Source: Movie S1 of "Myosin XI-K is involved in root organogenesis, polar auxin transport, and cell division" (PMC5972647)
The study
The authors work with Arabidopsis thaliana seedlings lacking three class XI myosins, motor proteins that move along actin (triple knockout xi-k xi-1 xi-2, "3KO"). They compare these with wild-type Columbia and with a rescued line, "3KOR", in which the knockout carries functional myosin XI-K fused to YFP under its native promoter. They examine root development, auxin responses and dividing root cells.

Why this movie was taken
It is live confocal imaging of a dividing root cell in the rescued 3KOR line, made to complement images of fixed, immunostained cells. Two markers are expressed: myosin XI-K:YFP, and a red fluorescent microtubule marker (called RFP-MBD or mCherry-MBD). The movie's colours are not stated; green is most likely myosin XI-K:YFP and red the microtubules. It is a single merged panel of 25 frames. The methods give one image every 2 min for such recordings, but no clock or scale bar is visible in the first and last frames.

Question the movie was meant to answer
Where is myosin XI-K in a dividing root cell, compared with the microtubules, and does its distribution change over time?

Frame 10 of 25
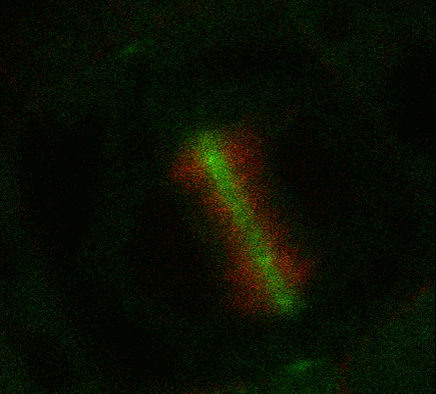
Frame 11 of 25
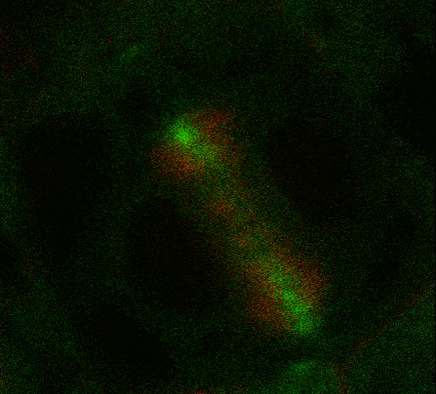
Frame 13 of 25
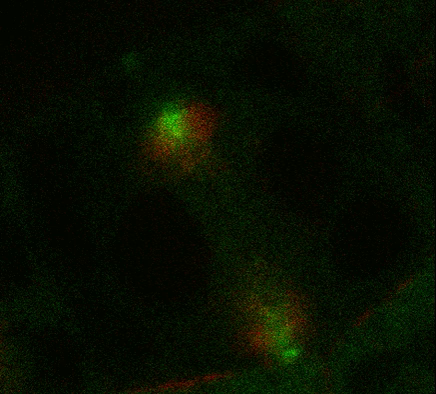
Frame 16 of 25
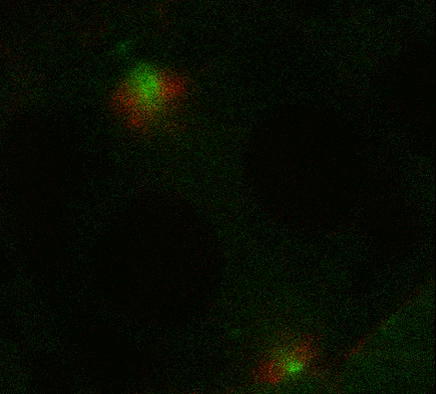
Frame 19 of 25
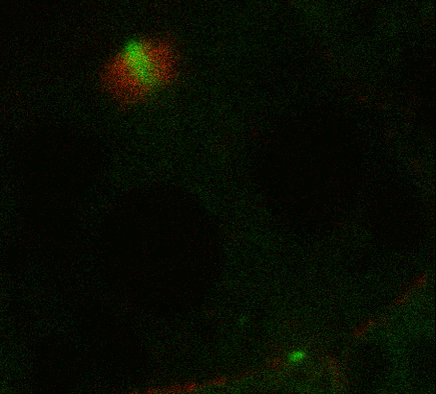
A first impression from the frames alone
XI-K reaches the cortex ahead of the flanking phragmoplast microtubules at both edges. Frames: at the first edge a thin XI-K strand extends beyond the paired microtubule patches to the cortical spot in frame 12, and microtubules close in by frame 13. At the second edge XI-K leads from frame 13, bridges the gap at about frame 17, and is then flanked by microtubules. The same order occurs twice in one cell. Established: myosin XI moves on actin, and actin lies around the leading phragmoplast edge in other plant cells. Inference: an acto-myosin link may capture or guide the edge in the last stretch. A midzone that simply protrudes past obliquely cut microtubule slabs is the plain alternative.

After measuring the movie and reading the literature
Myosin tip slightly leads microtubules; cortex already marked
In one dividing Arabidopsis root cell, myosin at both edges of the growing plate joined myosin already waiting at the side membrane slightly before the microtubules got there, but whether this guides the edge was not tested.

No z-stack, actin test, free-YFP control or second cell exists here, so guidance cannot be tested. What follows concerns one cell, with two edges of one plate.

A plant cell divides by building a plate outward between two slabs of microtubules. The claim is that myosin XI-K reaches the side membrane before them.

At 2 of 2 edges, XI-K joins the cortical spot before microtubule signal reaches that spot. At the lower edge the dark gap fills partly in frame 12, while red at the spot becomes substantial only in frames 13-14. At the upper edge the gap fills in frame 17 with red still near background; later red arrival is visible but cannot be timed because the spot merges with the plate.

Before joining, the green front leads the red at the upper edge in 7 of 8 frames (11-18) and at the lower in 3 of 3 (10-12) at half maximum. This is mostly 0.2-0.7 µm by my estimated scale, near the resolution limit. Against this, early frames can show green behind red by up to 13 pixels, the lower frame 13 value depends on how the cortical spot is excluded, and lower frames 16-18 show no lead or a lag. The direction is fairly consistent, the size is not secure.

"Reaches the cortex" also needs correcting: cortical XI-K was there already, bright at the lower site in frames 2-3 and distinct at both sites from frame 10. What is seen is two XI-K pools meeting.

Why the rim leads is untested. A passive projection of the midzone past the microtubules seems likeliest. I checked whether obliquely ended slabs explain it: red lags more toward the outside of the slab in upper frames 15-18, but not in upper frames 11-14 or lower frames 10-12, where red beside the midline also lags. Slab shape is thus only part of the answer. A rigid channel shift would not make both edges lead together in frame 12, and bleed-through is slight. An active actin-myosin link remains possible.

The source paper reports both pools and the leading-edge ring. Its Fig. 7, 28 min, seems to be frame 15 and shows the arrangement; Figs 5, 6, 8 and S6-S8 cannot test the order. The nearest paper I opened shows a myosin VIII inner ring reaching an outer cortical ring in moss. A 2024 Arabidopsis study of Myosin XI guidance, known to me by citation only, may already cover this.

Verdict: a small, repeated order in one cell, a detail of a known arrangement.

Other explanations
1. Active acto-myosin capture or guidance. For: actin spans the gap in moss; 3KO has more tilted phragmoplasts/spindles; maize opaque1 has late-guidance defects. Against: no test of cause here; source leaves mechanism open. About 20%.
2. Optical or sampling artefact (oblique section, focus, sequential channels, front-finding error). For: one plane, lead near resolution, early-frame errors to -13 px. Against: a rigid channel shift would give opposite signs at the two edges, but both lead at half maximum in f12; 7 of 8 upper frames agree over thresholds and blur. About 20%.
3. Bleed-through or display scaling: rejected as main cause (each channel normalised).
4. Generic cytoplasmic YFP filling the slab gap: unlikely from brightness, but free-YFP control not available; included in the passive share.

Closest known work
Nearest opened: PMC4171706, Wu & Bezanilla 2014: myosin VIII inner phragmoplast ring reaches an outer cortical ring; actin spans edge to cortex. Same geometry; differs in myosin class, species, and it has actin-depolymerisation data.
PMC5972558 (opened): commentary on the source; XI-K at CDZ and plate edge, cell-plate guidance and a cytoskeletal bridge discussed; no lead measured.
PMC10291019 (opened): commentary, maize XI OPAQUE1 needed in late guidance.
PMC11234383 (opened): actin and O1 promote TAN1 at fusion sites; cites XI at division site.
PMC13579333 (opened): maize o1 alleles with misguided phragmoplasts.
PMC2490694 (opened): actin at plate edge; inhibitor slows late expansion.
PMC11074315 (opened): microtubule leading edge, no XI order.
Not opened: Huang et al. 2024 (Dev Cell; bioRxiv 2022), XI recruited to the division site to guide phragmoplast expansion, known by title/citation and could already contain this; Sun et al. 2018, moss XI.
Left as new: only the measured small lead and join order of XI-K versus microtubules in one cell.

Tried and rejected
Axis-wide maximum profiles mixed plate and spot. The automatic upper-spot finder jumped to the plate after f14; restricted window used. Rigid channel shift and bleed-through rejected. Oblique slab test: supported in upper f15-18, not in upper f11-14 or lower f10-12, so withdrawn as sole cause. My earlier statement that the lower spot and wall move together is withdrawn: trackers disagree. Ten searches did not find Huang et al. full text.

